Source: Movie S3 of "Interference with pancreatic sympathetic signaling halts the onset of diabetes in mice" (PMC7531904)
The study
The authors use RIP-LCMV-GP mice, whose beta cells carry a viral protein, so that LCMV infection sets off a CD8+ T cell attack on the islets. They interfere with sympathetic signalling by drugs or denervation and film immune cells in the pancreas of living, anaesthetised mice.

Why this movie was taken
It shows a mouse given prazosin, a blocker of alpha-1 adrenoceptors, daily from the day after infection; companion movies show vehicle and 6-OHDA treatment. Imaging was on days 10 to 12 after infection. Blue is laser reflection, used to show islets (the legend says two are in view); green is CX3CR1-GFP (macrophages, also dendritic cells); red is DsRed in transferred, islet-specific P14 CD8+ T cells. Left panel: merge; right panel: apparently the red channel alone. Confocal z-projections, one stack every 20 s, printed clock 0 to 1240 s. No scale bar is seen; the image borders shift between frames.

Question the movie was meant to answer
How do the T cells and CX3CR1-GFP cells behave in and around the islets under prazosin?

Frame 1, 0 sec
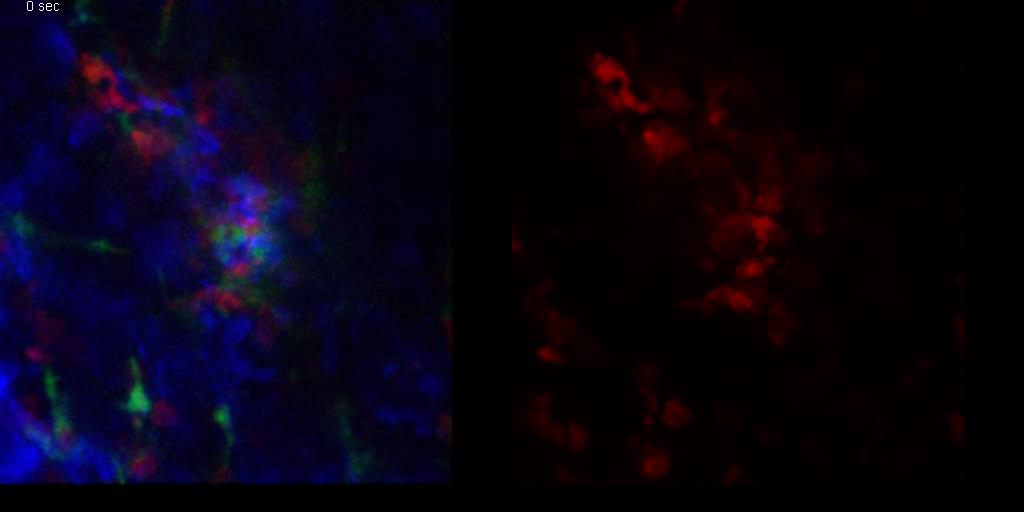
The islet is a cluster of endocrine cells within exocrine pancreas, and here its beta cells carry the LCMV glycoprotein. P14 CD8+ T cells recognise a peptide of that protein on MHC class I, so once LCMV has primed them they can enter islets, scan cells and kill those displaying it. In other work, islet macrophages and dendritic cells take up beta-cell antigen and can present it to T cells. Sympathetic fibres release noradrenaline, whose alpha-1 receptors act on vascular muscle and reportedly on some myeloid cells. Prazosin blocks that arm, and the movie asks how both cell types behave without it.

Infiltration is already established. DsRed T cells crowd in and beside the central reflective islet, mixed with a dense group of CX3CR1-GFP cells. A second T-cell cluster lies along the same reflective band; it may be the legend's second islet or, as I call it here, this islet's far end. More T cells border bright tissue in the field's corner, which need not be an islet: reflection shows exocrine tissue too (PMC4983548), and the companion movies have a similar bright corner. GFP cells outside the islet are mostly separate and elongated; one lies against a rounded T cell, and another has a T cell at its process tip. That could be antigen scanning, but a z-projection can overlay cells at different depths. One frame cannot tell arrested T cells from crawling ones.

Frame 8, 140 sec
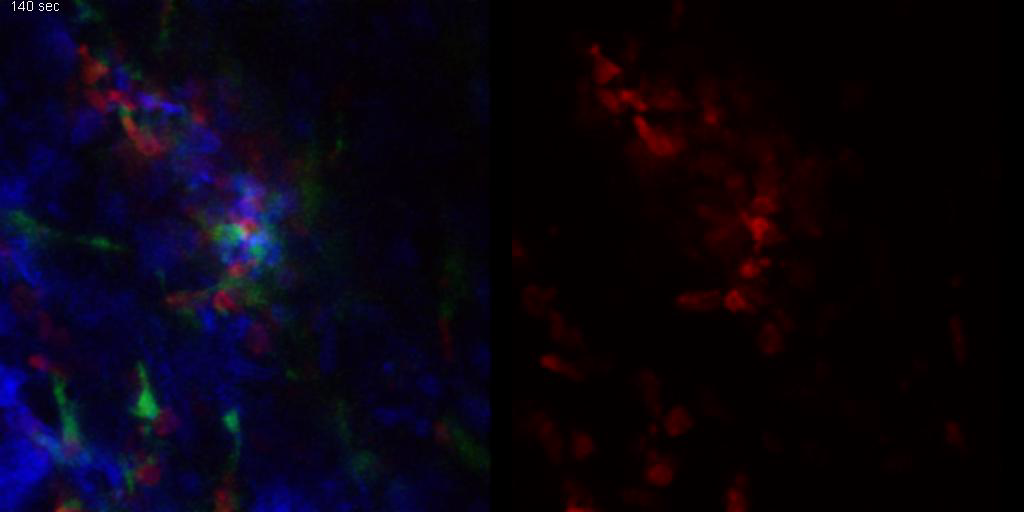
The P14 T cells are active but mostly stay where they are: over 140 s they remodel their shapes while few shift by even one cell width. At the far end of the central islet, the T-cell mass opens into angular, pointed bodies. Just below it, a blunt T cell gradually draws out a tapered end alongside a thin CX3CR1-GFP process. At the islet's opposite margin, an elongated T cell becomes distinct beside a compact one. Such polarisation implies actin-driven protrusion and myosin contraction, so these cells are probably probing neighbours while adhesion or antigen recognition holds them locally.

CX3CR1-GFP cells barely change: the separate ones keep their positions and processes, as sessile tissue macrophages usually do. The rounded T cell remains beside its GFP neighbour, making chance passage less likely, though overlap in depth is still possible. T cells newly visible at the field's lower border come from the shifting image edge, not recruitment. Without the vehicle movie, none of this can be credited to prazosin.

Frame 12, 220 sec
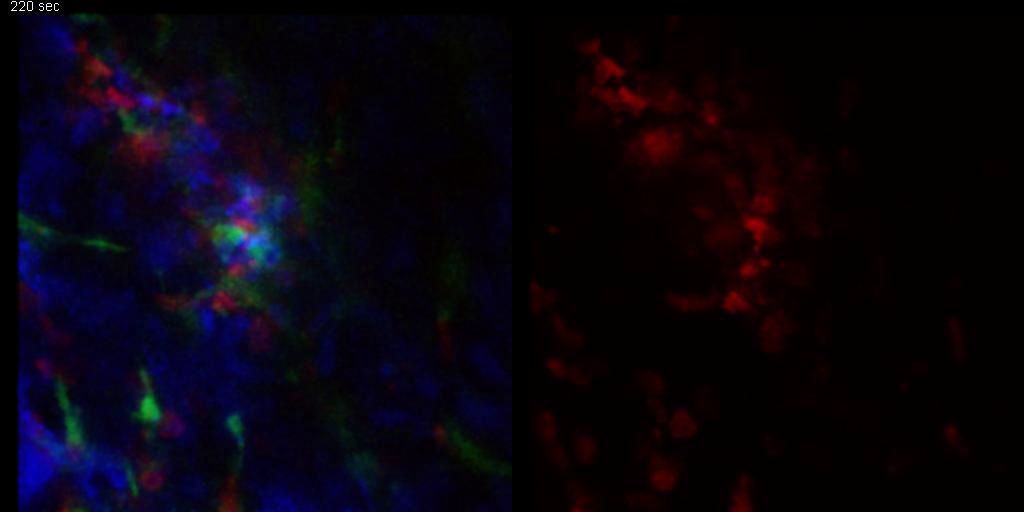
The P14 T cell beside the thin CX3CR1-GFP process, at the far end of the central islet, abandons its polarised shape: it keeps its taper until about 160 s, is compact by 180 s and has barely changed place by 220 s. The taper built up gradually but vanished within about 20 s, which suits a protrusion or tail detaching and being pulled in by actomyosin contraction. The cell also looks dimmer and more diffuse, so its tapered part may instead have tilted out of the imaged depth. Either way, it extended without travelling, as a T cell probing locally would.

At the islet's opposite margin, the elongated T cell's outer tip creeps slightly away from its compact neighbour, which turns more angular. The separate GFP cells stay put, and the rounded T cell still abuts its GFP partner after 220 s. This favours a lasting association, but without a calcium or signalling reporter antigen recognition remains a guess.

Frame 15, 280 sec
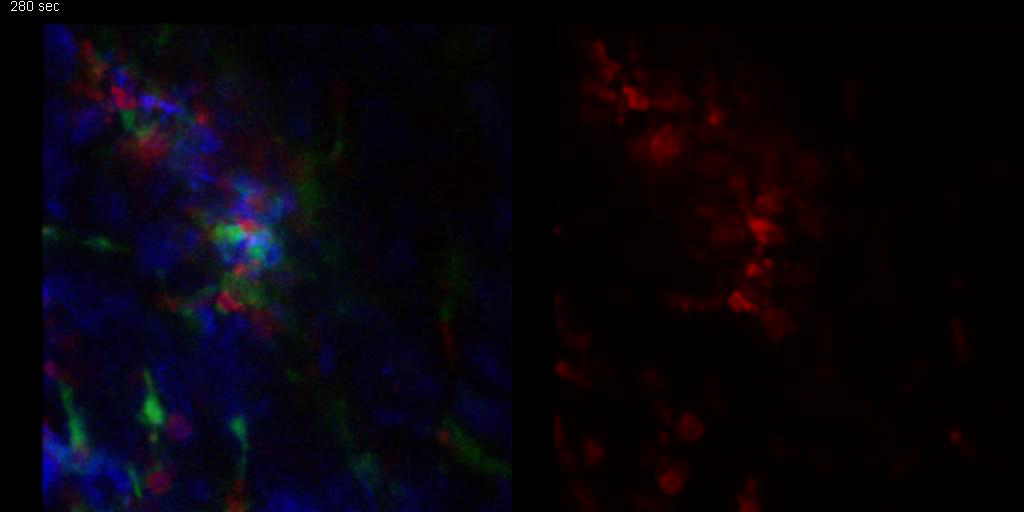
The P14 T cells keep changing shape without leaving their sites, so the islet still behaves as a place of retention more than transit. At the far end of the central islet, the upper of the angular T cells becomes thin and broken up, while the one below stays bright and bears a slender downward projection by 280 s. At the opposite margin, the compact T cell loses its triangular outline and extends a lobe away from its elongated neighbour, probably by actin-driven protrusion. That neighbour fades without clearly retracting, and a separate thin GFP cell fades too, so slight depth drift may explain part of both changes.

The rounded T cell keeps almost the same offset from its GFP partner, and its outline becomes smoother. This is compatible with stable adhesion, although a stationary T cell beside a sessile macrophage would look the same without any signalling.

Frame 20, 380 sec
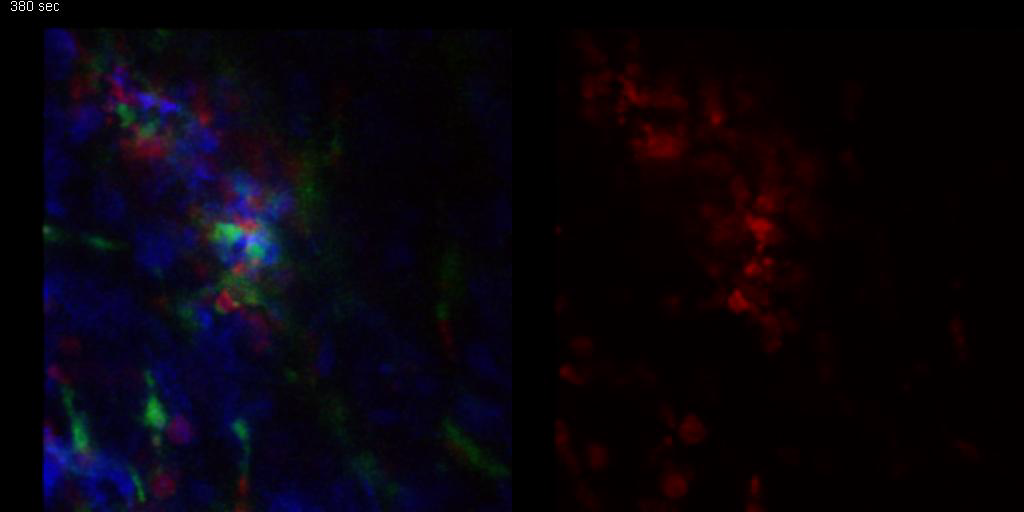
Some P14 T cells now change their local contacts while the wider infiltrate stays anchored. On the islet side away from the rounded T cell, a small DsRed body at the tip of a long CX3CR1-GFP process slides along it by most of a T-cell width between 280 and 380 s, doubling in length as it dims to a streak. The process stays, so this is probably a T cell crawling or spreading along its neighbour, although part of the dimming may be lost depth.

At the central islet's near margin, the elongated T cell thins and breaks up from about 320 s and is almost gone by 380 s, while a GFP arm becomes visible at the same site and the compact T cell persists. The T cell may have retracted or left, but a slow depth change could also exchange one cell for the other. At the far end, the angular T cells become finer strands above a broader body. A GFP cell among them shows a curved arm at 340 s and a second rounded body there by 380 s, so GFP cells inside the cluster may be less still than those outside.

The rounded T cell keeps its GFP partner throughout, so lasting and short-lived associations probably coexist here. Neither shows antigen recognition or a prazosin effect.

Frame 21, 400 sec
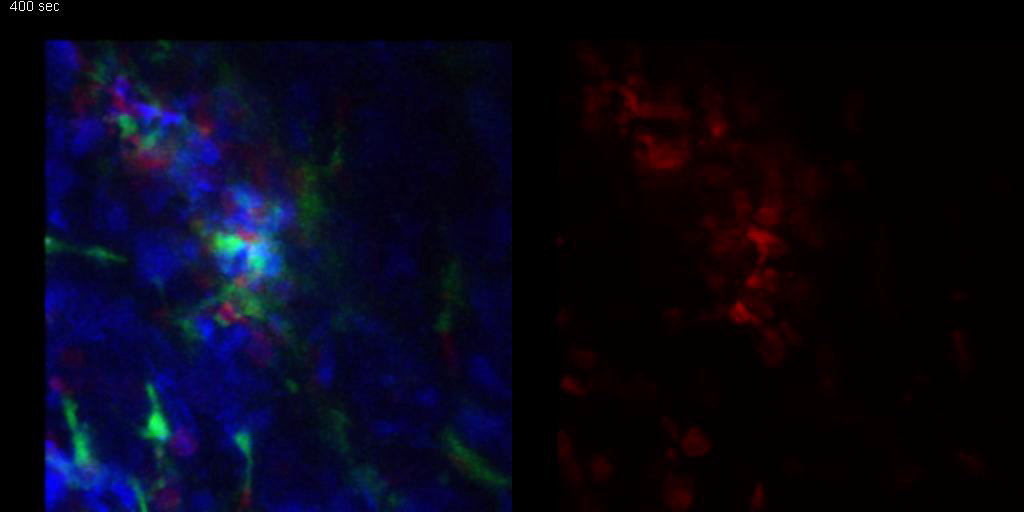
The P14 T cells and CX3CR1-GFP cells keep their arrangement over these 20 s, so the infiltrate still looks held in place rather than streaming through the islet. Everything moves together with the shifting image edge, including the rounded T cell and its GFP partner, whose association now spans 400 s.

Within the central islet, a T cell between the brightest GFP bodies takes on a more branched outline, and the compact cell at the near margin looks less solid; both could reflect actin-driven probing. GFP and reflection jump by about half across the whole field while DsRed stays the same, which suggests changed detection settings rather than depth or stronger reporter expression. The GFP arm spreading sideways below the islet therefore looks fuller without having grown; it was already faintly present. DsRed is unaffected, yet the elongated T cell does not clearly reappear, which mildly favours its having retracted or moved away.

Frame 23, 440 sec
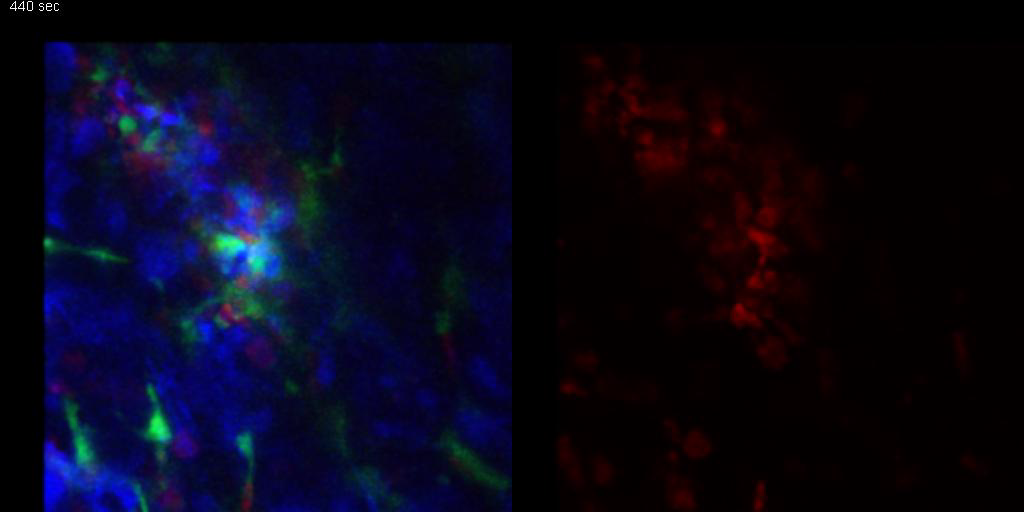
The infiltrate remains anchored, but cells within it continue to remodel. At the central islet's near margin, the compact P14 T cell persists, while only a faint residue marks where the elongated one faded; DsRed there has not recovered since 400 s, so that cell has probably left or lies out of the imaged depth. At the far end, the broader T-cell body loses definition while a small rounded profile separates out above it, and a GFP body close by becomes rounder. This suggests that both cell types are shifting against each other in a crowded space, though overlap in depth could mimic it.

On the islet side away from the rounded T cell, a CX3CR1-GFP cell shows a clear sideways branch at 440 s. It was already there in the first minutes, so it is a standing process whose visibility flickers, not a new extension. The rounded T cell's partner also shows a faint fine process, while its body and the T cell stay together. In isolated mouse islets, resident macrophages stay anchored beside vessels and sample with moving filopodia (PMC5938291); these may do the same, but tip movement is not resolved here.

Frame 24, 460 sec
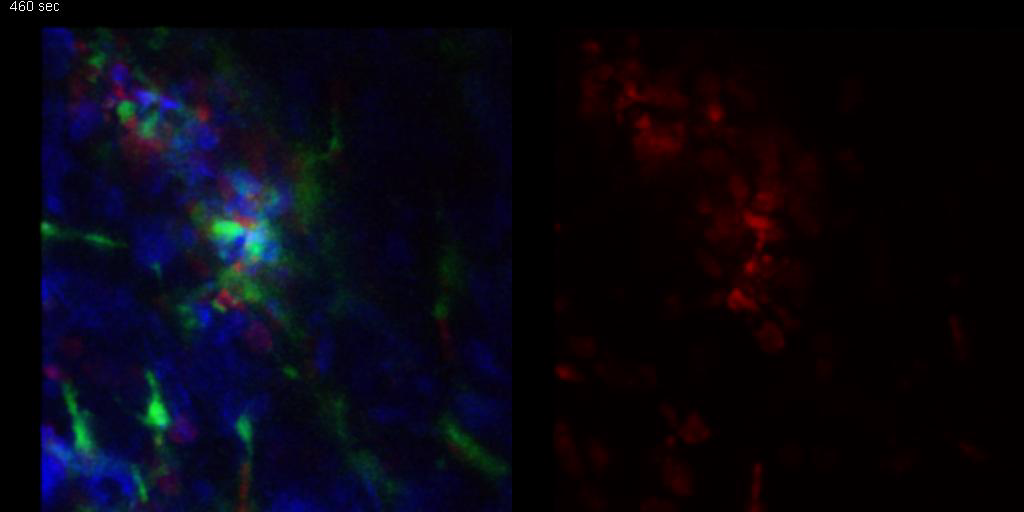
The P14 T cells and CX3CR1-GFP cells stay in place over these 20 s, so the infiltrate remains anchored and changes mainly in outline. The rounded T cell is the clearest case: it becomes angular, with a blunt point, yet stays beside its GFP partner. That suggests cortical actin is still remodelling in a T cell that is held, not inert, though one frame cannot show whether it is beginning to polarise.

At the central islet's near margin, the compact T cell persists and the site of the earlier elongated cell stays almost empty. At the far end, the broader T-cell body regains definition beside the small rounded profile, which weakens my suggestion that cells were shifting against each other there. The GFP cell's sideways branch is a little fainter by 460 s but keeps its course, as a standing process would.

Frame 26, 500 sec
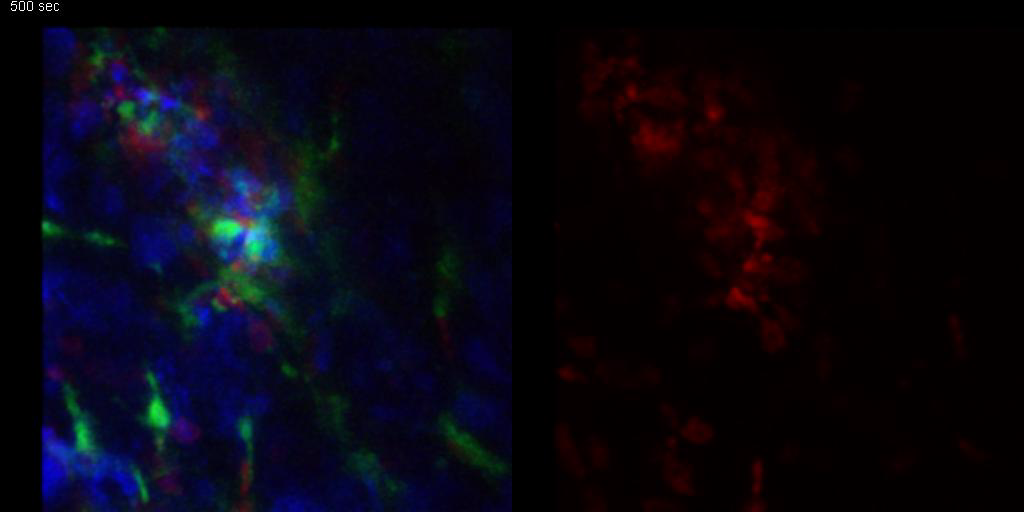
The rounded P14 T cell gives up its angular shape without leaving its site: its blunt point persists at 480 s, but by 500 s the cell is smooth and oval again. Polarisation therefore did not lead to crawling here, which fits a brief actin-driven bulge pulled back by cortical tension in a cell that is still held. Its centre lies slightly farther from its GFP partner, but the two remain neighbours and the shift is too small to call detachment.

At the central islet's near margin, the compact T cell becomes narrower and longer while staying in place, probably through local remodelling, although tilting would look similar. At the far end, the small rounded profile blends back into the broader T-cell mass, so it was probably never a cell separating off.

The CX3CR1-GFP arm below the islet sharpens again along its earlier course, supporting a standing process that depth changes reveal rather than new growth.

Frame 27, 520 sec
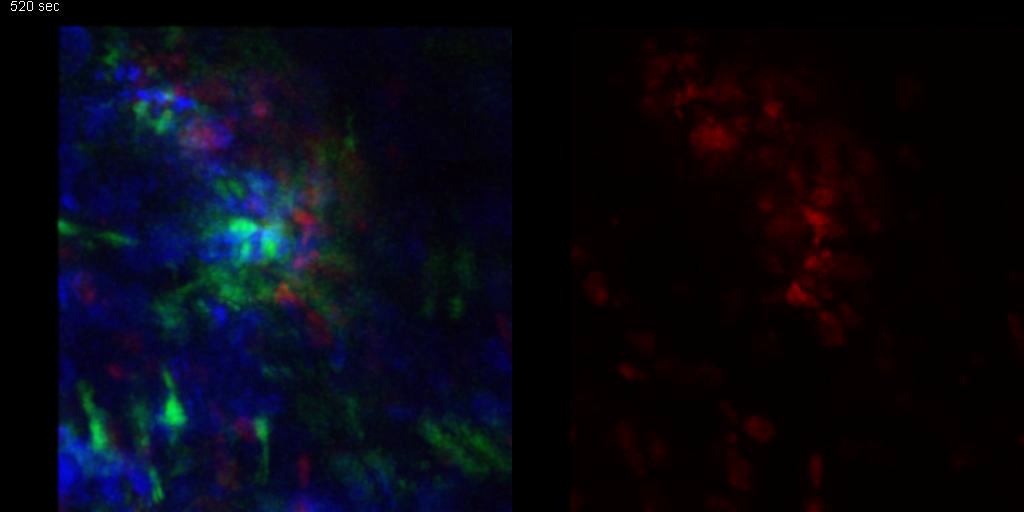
The P14 T cells almost certainly did not leave their CX3CR1-GFP neighbours here. DsRed cells throughout the field, inside the islet and well outside it, are displaced in the same direction by about the same distance while keeping their arrangement among themselves; the GFP cells and reflective islet shift much less. T cells crawling independently would not move in such lockstep, so tissue motion between channel acquisitions, or faulty alignment, is the likely cause.

The rounded T cell therefore only appears to have swapped its GFP partner for the next GFP cell along, and its contact cannot be judged at 520 s. The islet T cells now seemingly outside the brightest GFP bodies carry the same offset. Faint doubled GFP profiles also fit motion rather than new processes.

What remains readable is that T cells hold their mutual spacing and GFP cells hold theirs, so neither population shows independent migration over these 20 s.

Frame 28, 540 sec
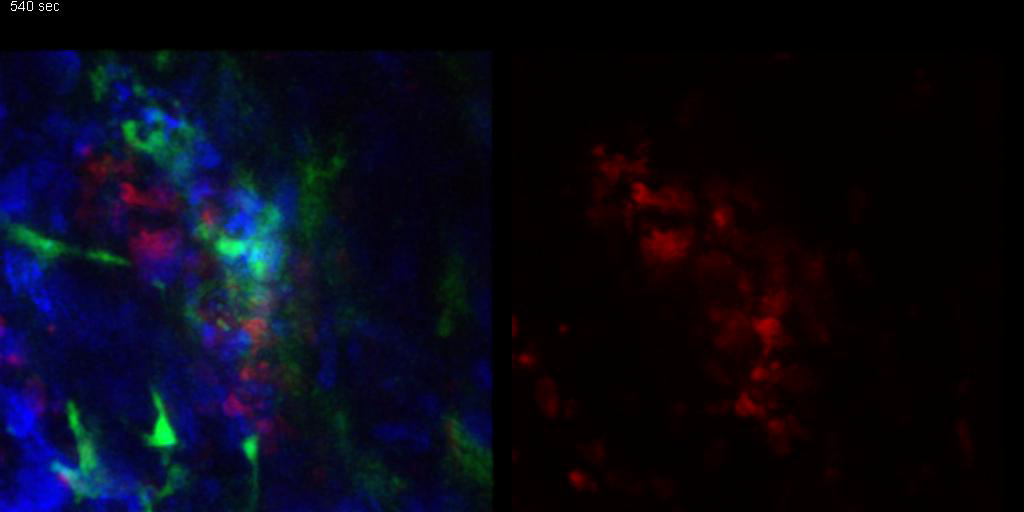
The P14 T cells are still being carried as a block, not crawling out of the islet. By 540 s the whole DsRed pattern lies about three cell widths from its place among the CX3CR1-GFP cells, yet the broad T-cell mass at the far end, the chain through the central islet and the scattered cells outside keep almost the same spacing. The offset is larger than at 520 s and now runs roughly at right angles to it. T cells do not travel that far or turn together in 20 s, so animal or tissue motion between channel acquisitions, or faulty alignment, is the probable cause.

The apparent escape of T cells into the exocrine tissue, and the new overlap with the long GFP process, are therefore not contacts to count. The rounded T cell has probably been carried out of view.

The separate GFP cells keep their shapes and positions relative to each other, as sessile cells would. The arm below the islet largely disappears while nearby GFP bodies persist; a depth change is likelier than retraction.

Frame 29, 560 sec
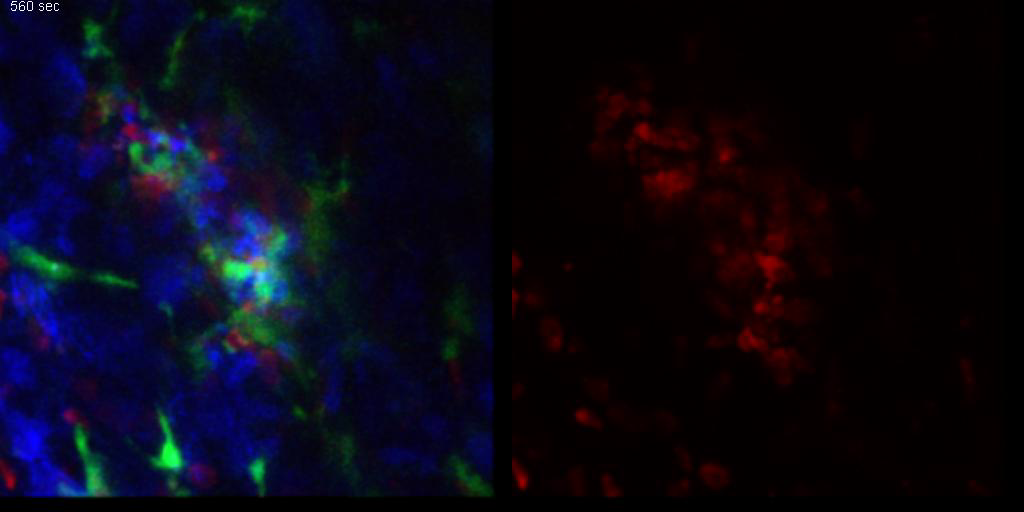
The P14 T cells return to the islet as a block, which shows that they never left it. In 20 s the DsRed pattern shifts back by about three cell widths, with the broad mass at the far end, the chain through the central islet and the scattered cells outside keeping nearly the same spacing. Independently crawling T cells would not reverse together like this, so the apparent escape at 520 to 540 s was motion or faulty alignment between channels.

The channels are now back in register to within a small fraction of a cell, and T cells again lie among the CX3CR1-GFP bodies in the islet. Outside it, a rounded T cell reappears beside the triangular GFP cell. It is probably the same pair, now with a gap of about a quarter of a cell, slightly wider than at 500 s. A second T cell is again at the tip of the neighbouring GFP process, where one has sat since the first frame. Both associations therefore probably lasted through the disturbance.

The separate GFP cells keep their shapes and spacing, consistent with sessile cells. GFP processes appearing beyond the islet come into view with the shifted image edge, not by recruitment.

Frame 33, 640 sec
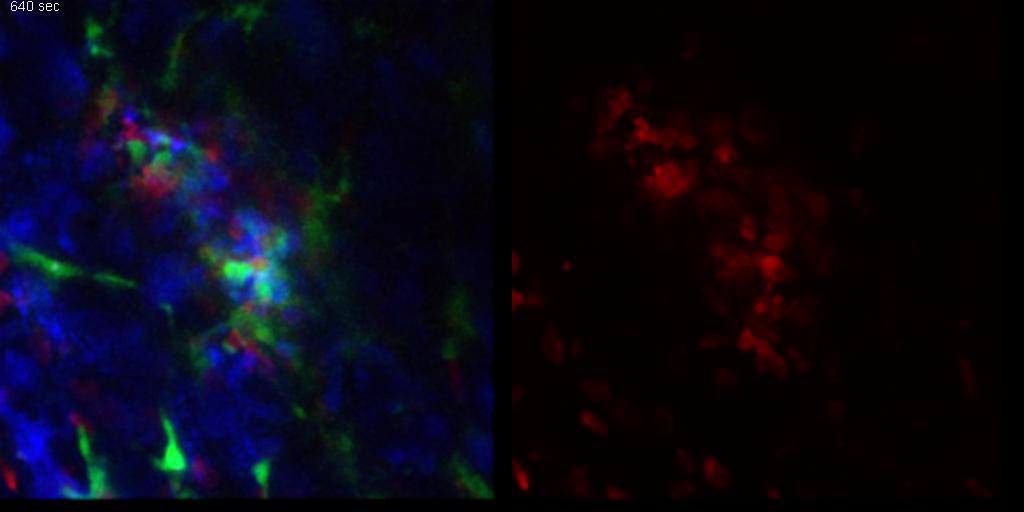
The P14 T cells are still held in and around the islet, but the rounded one now polarises toward its partner. From about 600 s its brightest part gathers into a lobe facing the triangular CX3CR1-GFP cell, and by 640 s this lobe has started up the GFP cell's flank while the rear stays behind. The channels keep a steady register for these 80 s and the GFP body does not move, so the T cell is probably extending an actin-driven leading edge, although contact itself is not yet visible.

The T cell at the tip of the neighbouring GFP process gradually lengthens along that process, shifting less than its own length. This suggests actin-driven spreading or slow crawling along a neighbour, although overlap in depth remains possible.

In the islet end nearest these cells, the compact T cells open by 640 s into slender oblique extensions, while at the opposite end the broad T-cell mass becomes more compact. Both fit local probing in a crowded infiltrate; the former is mainly a last-frame change and could be a depth shift. The separate GFP cells keep their bodies and main processes in place, as sessile cells would.

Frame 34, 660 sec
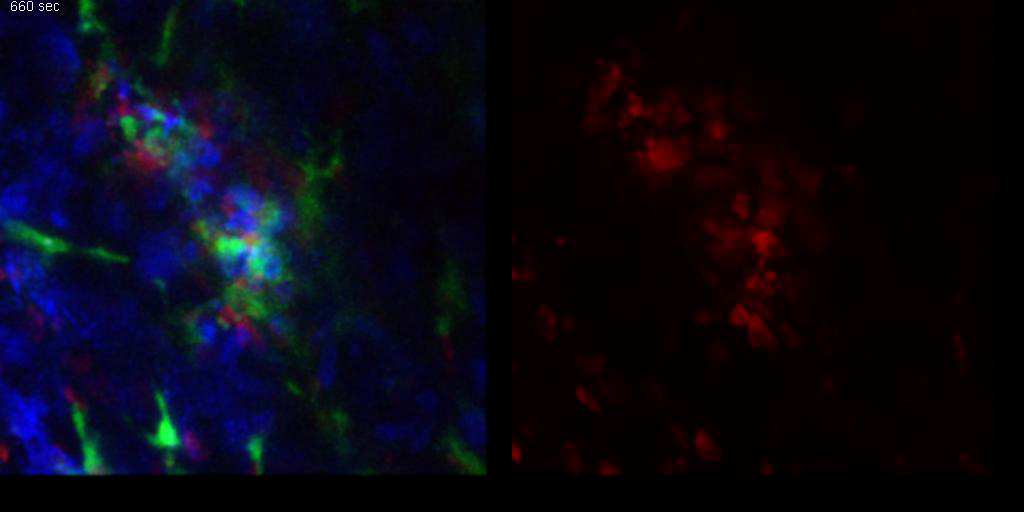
The P14 T cells and CX3CR1-GFP cells keep their sites over these 20 s. The islet, both cell types and the image edge move together, so this is whole-tissue motion or its correction, not migration.

In the islet end nearest the triangular GFP cell, the T cells keep the slender oblique extensions that opened by 640 s. Their persistence makes a momentary depth shift less likely and supports real elongation, probably by actin-driven protrusion in cells that remain attached.

The rounded T cell stays polarised: its body narrows, and its bright lobe lies alongside the flank of the triangular GFP cell, with the gap between them slightly smaller. This fits a leading edge advancing on its partner rather than a brief bulge pulled back. The T cell at the neighbouring GFP process stays elongated along its tip, favouring a continuing association over a passing one, though depth overlap remains possible. At the opposite islet end, the broad T-cell mass only looks slightly more diffuse, too little to call a change.

